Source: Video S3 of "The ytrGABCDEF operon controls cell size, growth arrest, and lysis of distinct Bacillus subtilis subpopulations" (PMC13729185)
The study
The authors compare B. subtilis strains lacking all or parts of the ytr operon, which encodes putative ABC transporter proteins, under different temperature conditions. YtrA is the operon's repressor, so deleting ytrA makes the remaining genes constitutively expressed; YtrB is an ATP-binding subunit.

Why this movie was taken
It is one of a set of timelapses, one per strain, following single cells over time. This one shows strain GP3193 (ΔytrAB), which constitutively expresses an incomplete operon. Overnight cultures grown at 37°C were diluted, grown in liquid at 24°C for 4 h, re-adjusted to OD600 0.05 and spotted on a thin film of 1.2% agarose with 10% LB. Single panel, phase contrast only (100X objective), with no fluorescent marker; cells appear dark on grey. Recorded at 24°C, one image every 5 min for 6 h (73 frames). Field of view 134.5 µm; no clock or scale bar in the frames.

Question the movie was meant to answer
What do individual cells of this mutant do over time at 24°C, in growth, division, size and appearance, and do all cells behave alike?

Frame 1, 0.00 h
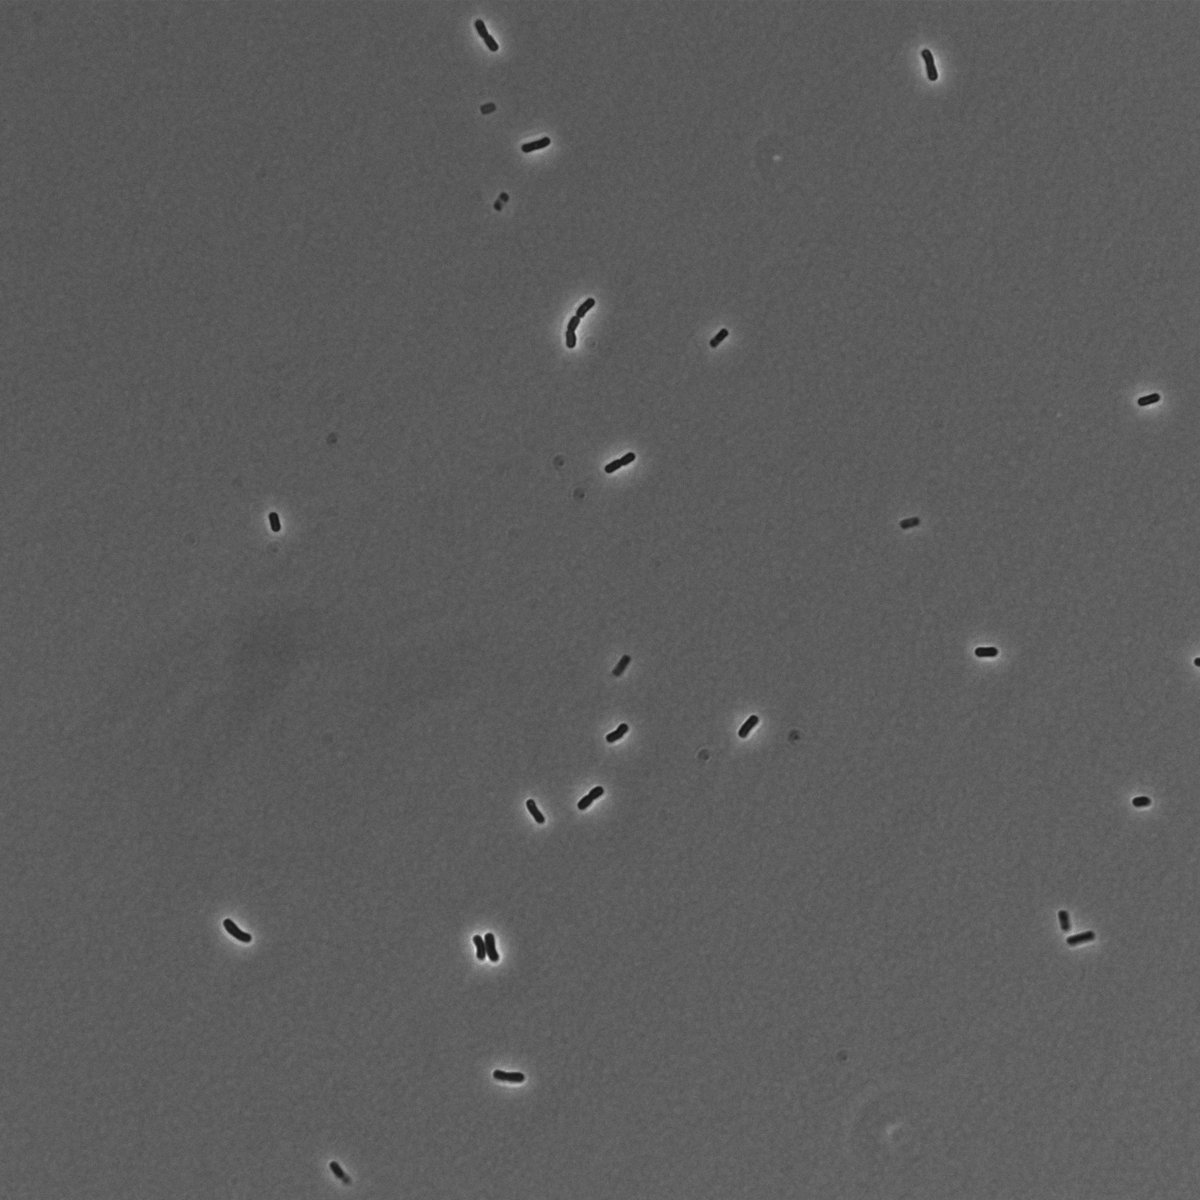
These are single *Bacillus subtilis* rods, each enclosed by a thick peptidoglycan and teichoic acid wall. A rod normally elongates by inserting new wall along its sides, then builds a septum at mid-cell and splits into two daughters. Deleting ytrA removes the operon's repressor, so the remaining ytr genes are always on. Without YtrB, an ATP-binding subunit, the putative transporters they encode are incomplete. The movie asks whether cells carrying this partial machinery can grow and divide at 24°C, where membranes are stiffer and wall synthesis is slower than at 37°C.

After 4 h in the cold, the population is sparse and already mixed. Most cells are phase-dark, meaning dense, intact cytoplasm, and measure about 2–4 µm. That is short: most wild-type rods filmed the same way start at about 5–11 µm, some of them joined pairs. Several cells are constricted at the middle, and one chain of three, about 6–7 µm long, remains joined, so division was under way or daughters had not yet separated when the cells were spotted.

A minority are paler, including two short cells near the top and one right of centre, and one rod near the bottom fades at one end. The lower of the two short cells already holds two dense ends around a clearer middle. These cells have probably lost cytoplasmic content through envelope damage, though slight defocus could contribute. Growth and viability cannot be judged from one frame.

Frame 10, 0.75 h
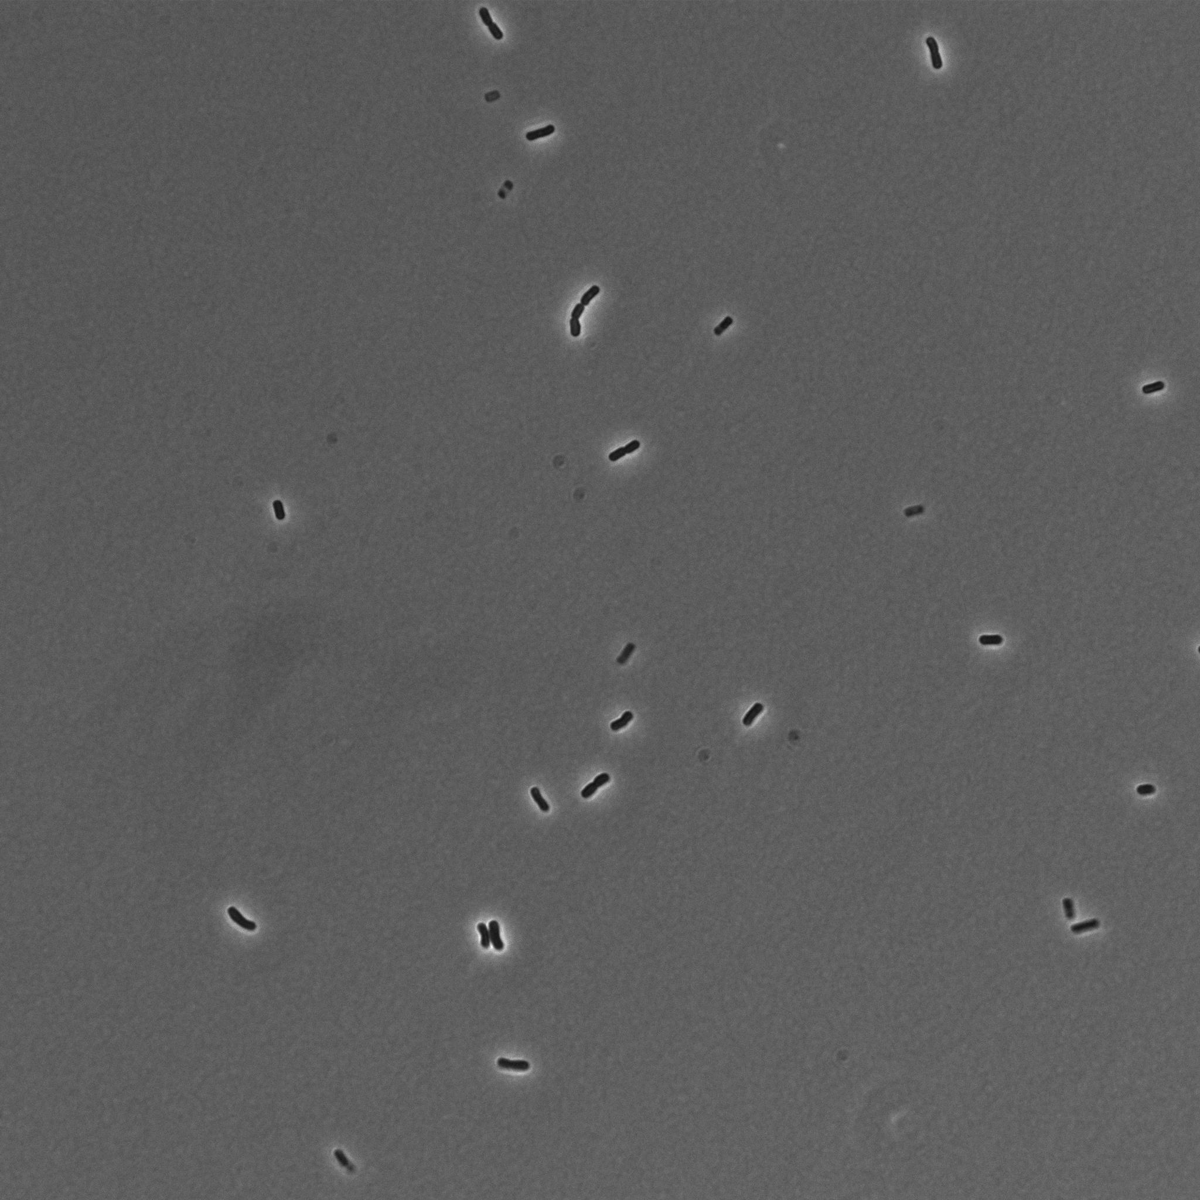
One cell is growing from the start, while the others barely change. The constricted rod below the centre lengthens by about 8% in 45 minutes, from 3.5 to 3.8 µm, so it already has the turgor and wall supply to extend. The other phase-dark rods change by no more than about 2%, close to the measurement limit, and none completes a division. The constricted rods and the chain keep their joined halves, so septation or the hydrolysis of wall between daughters has not visibly advanced.

Slow metabolism at 24°C and transfer to dilute medium do not readily explain this, because wild-type cells filmed the same way add about 40% to their mass area over the same 45 minutes. A long lag in these mutant cells, or damage they brought with them, is more likely.

The pale cells do not recover their density. In the lower short one near the top, one of the two dense ends becomes slightly smaller, which fits slow leakage or degradation of cytoplasm within a wall that still holds its shape. No dark cell clearly turns pale.

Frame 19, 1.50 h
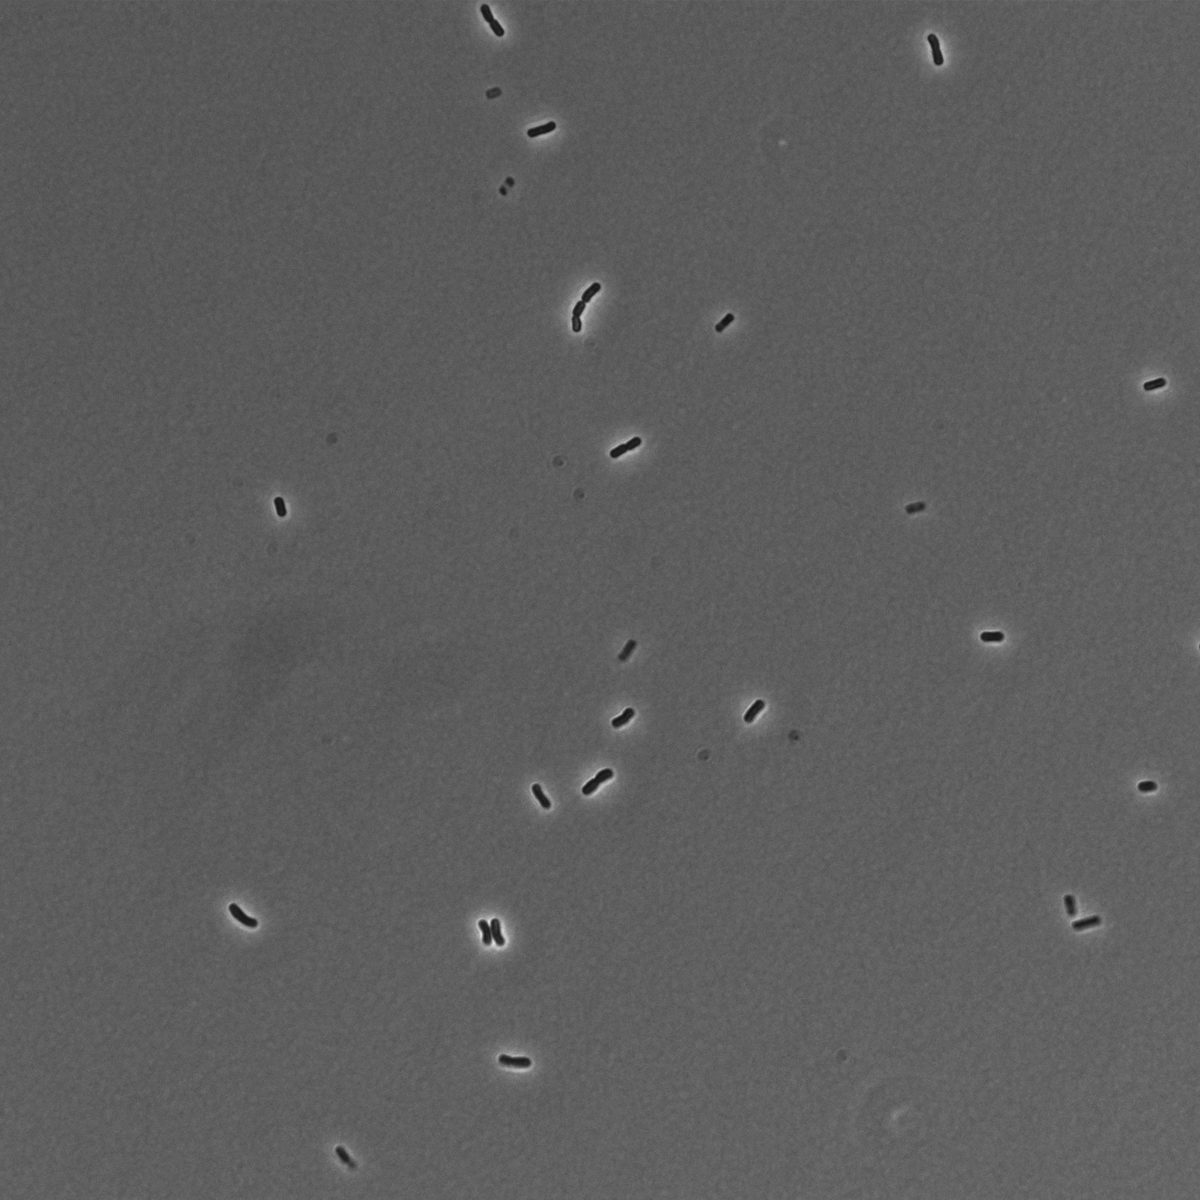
Several cells suddenly contract while most of the population stays stalled. Between 0.75 and 0.83 h the end cell of the three-cell chain, on the side toward the bottom, shrinks by about a fifth and pales in one step, while its two joined neighbours keep their density. Between 1.00 and 1.08 h the upper half of a dense rod near the top right does the same, then regains most of its size and density within about half an hour. Between 1.08 and 1.17 h the larger rod of the side-by-side pair becomes shorter, narrower and paler, opening a clear gap to its neighbour, and stays that way.

Loss of volume within five minutes, without collapse of the outline, suggests sudden turgor loss, probably from a membrane failure that lets water and small solutes escape. The rod that refills must have resealed and pumped solutes back, so it was probably alive. Because one half contracts without the other, a closed septum probably already separates their cytoplasms.

The constricted rod below the centre keeps growing, by another 8% to about 4.1 µm. The other dense rods keep their length and none divides. Wild-type cells filmed the same way have more than doubled their mass area by now, so temperature and transfer alone do not explain the arrest, though one field per strain cannot prove that the mutation does.

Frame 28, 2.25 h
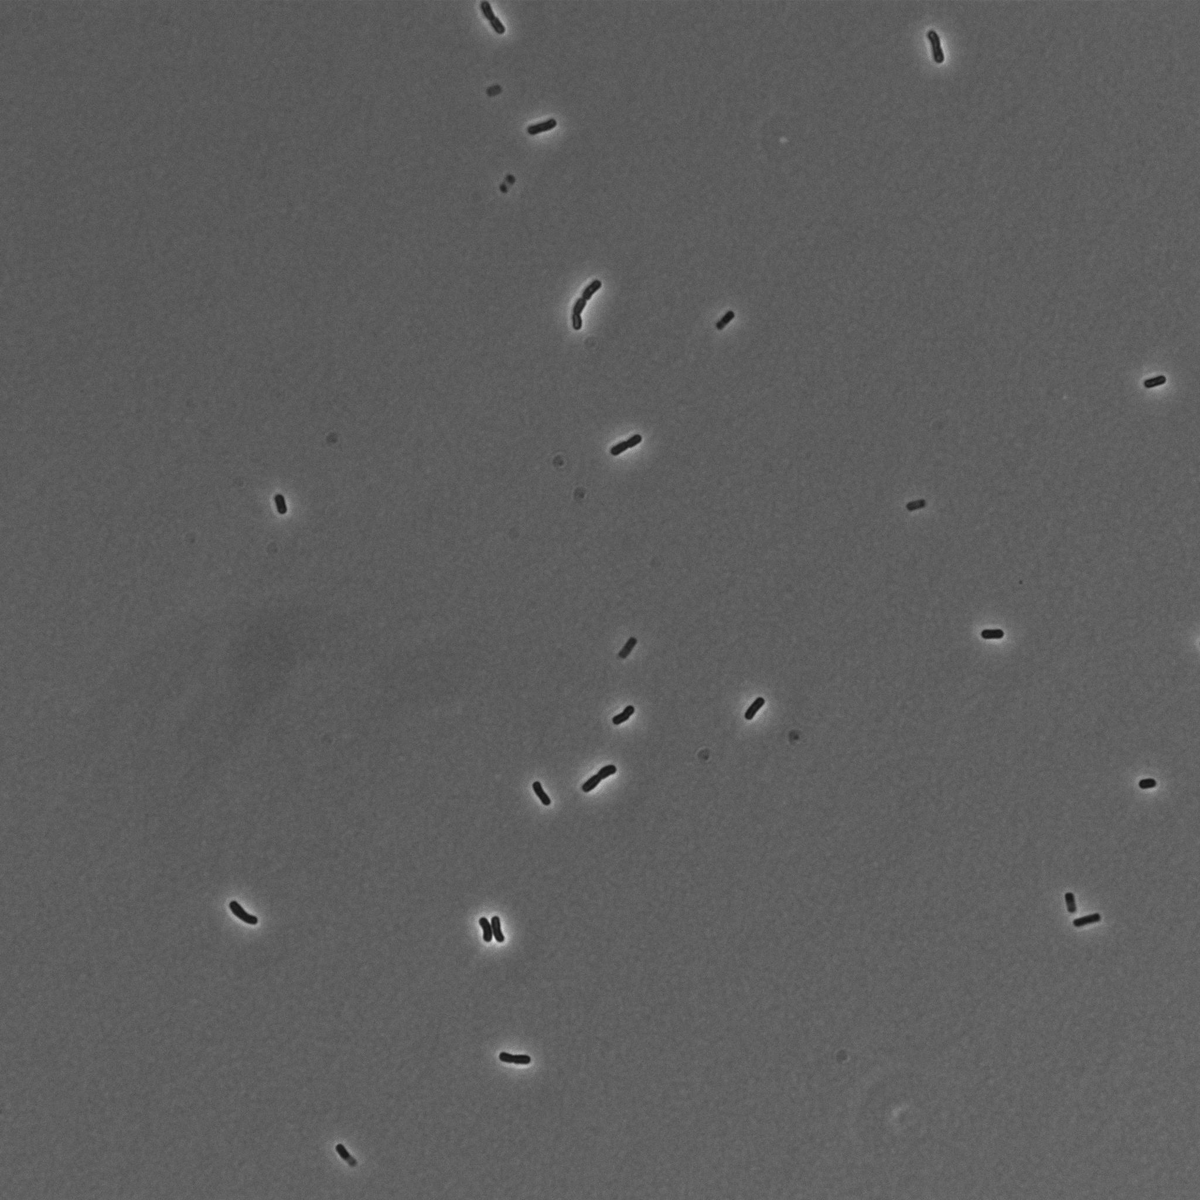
Growth is clearly uneven across the population. The constricted rod below the centre keeps elongating, by about 10% over these 45 minutes, to 4.5 µm. At this pace it would double in roughly 5 h, slightly faster than before. It must therefore have enough turgor, metabolism and wall synthesis to extend, although its halves remain joined.

Most other phase-dark rods keep their length, and no cell completes a division. Since neighbours on the same film differ, medium and temperature alone do not explain the arrest. Cells probably differ in inherited damage or in how fast they leave lag, though dense cytoplasm alone does not prove that the static ones are alive.

The shrunken end cell of the three-cell chain swells slightly but is still pale, so it may be starting to refill. The contracted rod of the pair does not re-expand. A focus change at about 1.7 h makes cells near the top look paler and those near the bottom darker, so that shift in density is not biological. The rod near the bottom keeps its pale end even when sharply focused, so local cytoplasmic loss fits better than defocus.

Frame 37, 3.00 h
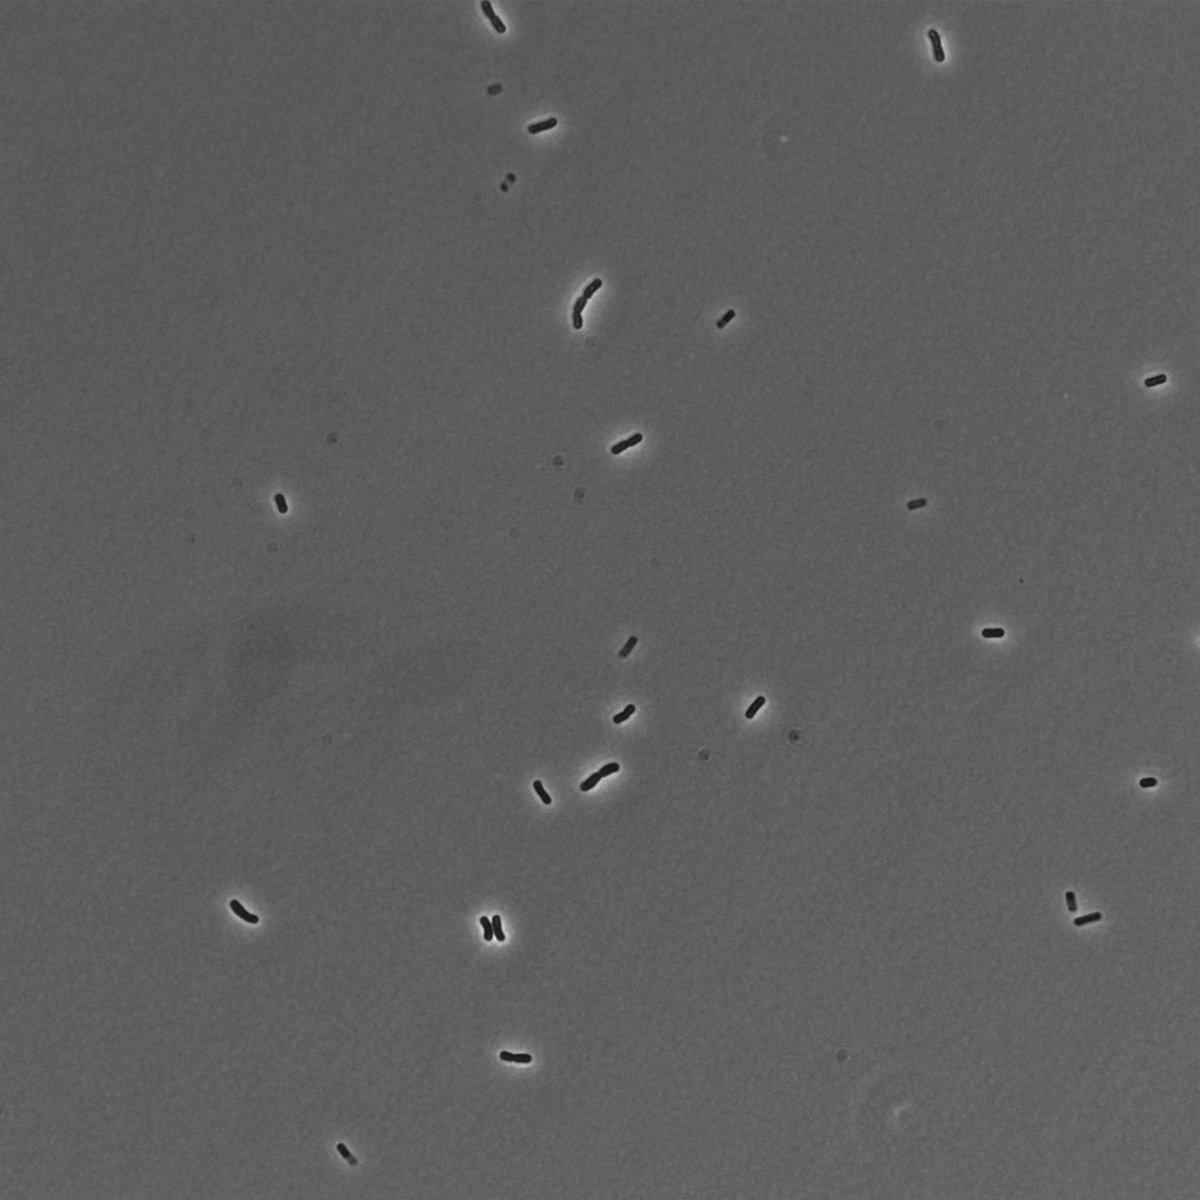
One cell is now growing clearly, and a damaged one is recovering, while most neighbours stay arrested. The constricted rod below the centre lengthens by about 13%, to 5.0 µm, faster than before; at this rate it would double in about 4.5 h. Both halves contribute, and the constriction between them is sharper with a slight bend, so each half is probably a nearly complete daughter inserting its own side wall. They remain joined, presumably because the shared wall has not yet been hydrolysed.

The end cell of the three-cell chain, which had shrunk and paled, is regaining density while its neighbours stay constant. That fits a resealed membrane and re-accumulated solutes, which probably needs an energised cell, so at least this non-dividing cell seems to be alive.

Most other dense rods keep their length, and none divides. The short rod to the right of the chain becomes slightly paler in a zone near one end, too weakly to interpret alone. The contracted rod of the pair does not re-expand. For the remaining cells, phase contrast cannot tell dormancy from death.

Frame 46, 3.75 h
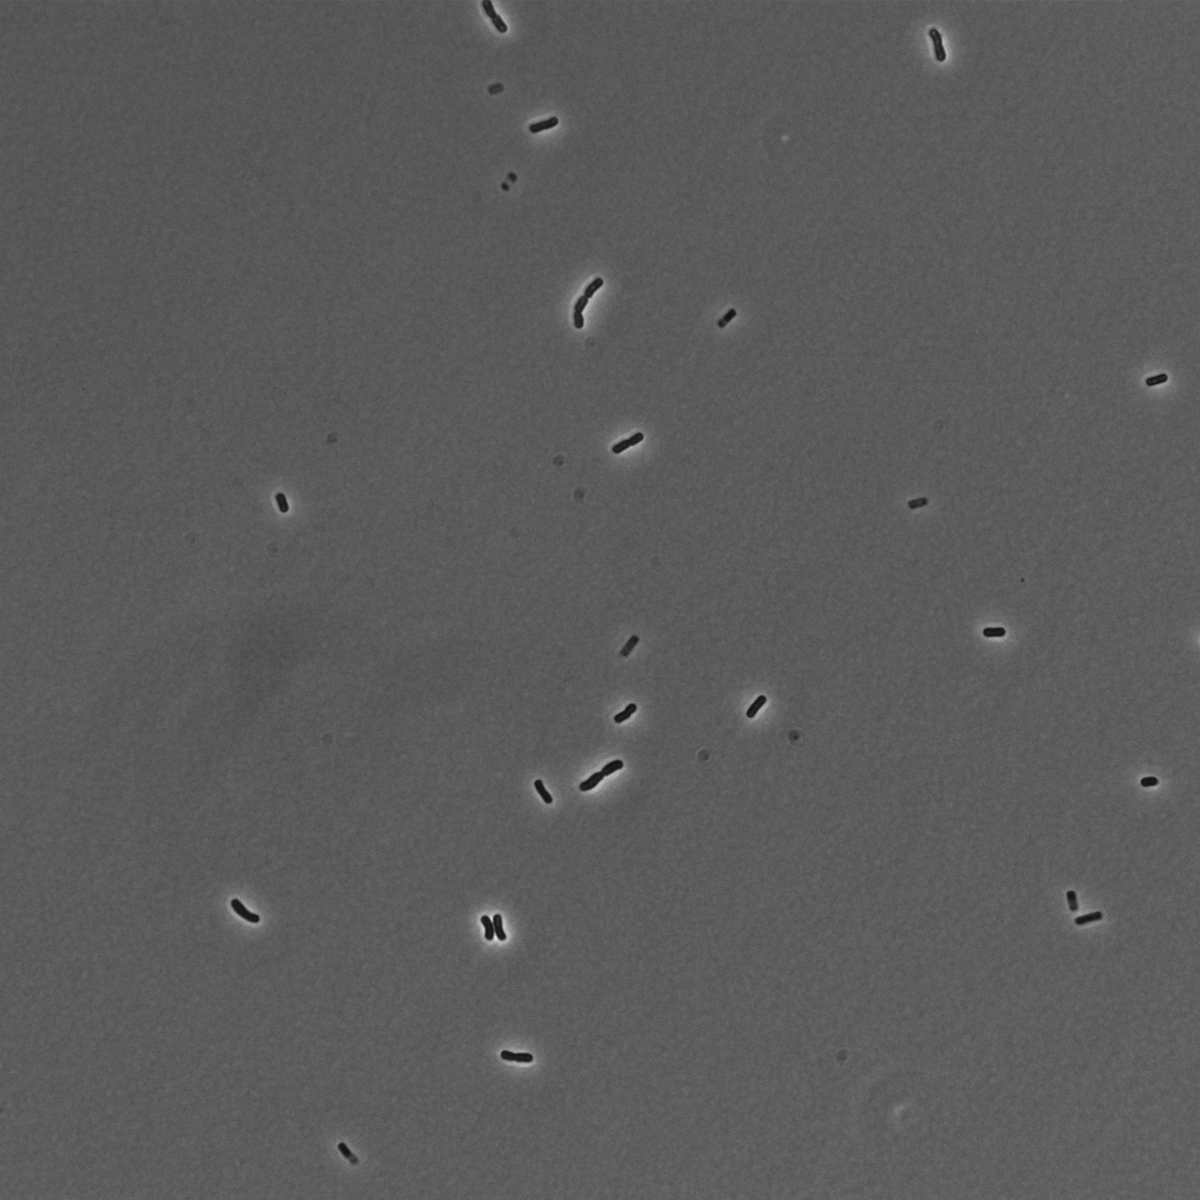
The growing rod keeps its pace while most of the population stays arrested. The constricted rod below the centre lengthens by about 12%, to 5.6 µm, fitting a doubling time of about 4.4 h. This steady extension means it is sustaining turgor, precursor supply and side-wall insertion, so it is not swelling briefly. The notch between its halves is deeper, which fits daughter poles being shaped as shared wall is cut away. The halves remain in contact, and phase contrast cannot show whether their cytoplasms are already separate.

Two other constricted rods, the small one just above the growing rod and the one near the bottom, extend by about 2–3%, so very slow growth may be starting in them. The remaining dense rods stay within measurement error. The shrunken end cell of the three-cell chain has now returned to about its original density, so its damage was reversible.

Damage in other cells goes the opposite way. The short rod to the right of the chain loses density steadily in a zone near one end, which suggests slow leakage or breakdown of cytoplasm. The contracted rod of the pair does not re-expand. Most cells show stable arrest rather than progressive lysis, though intact outlines do not prove viability.

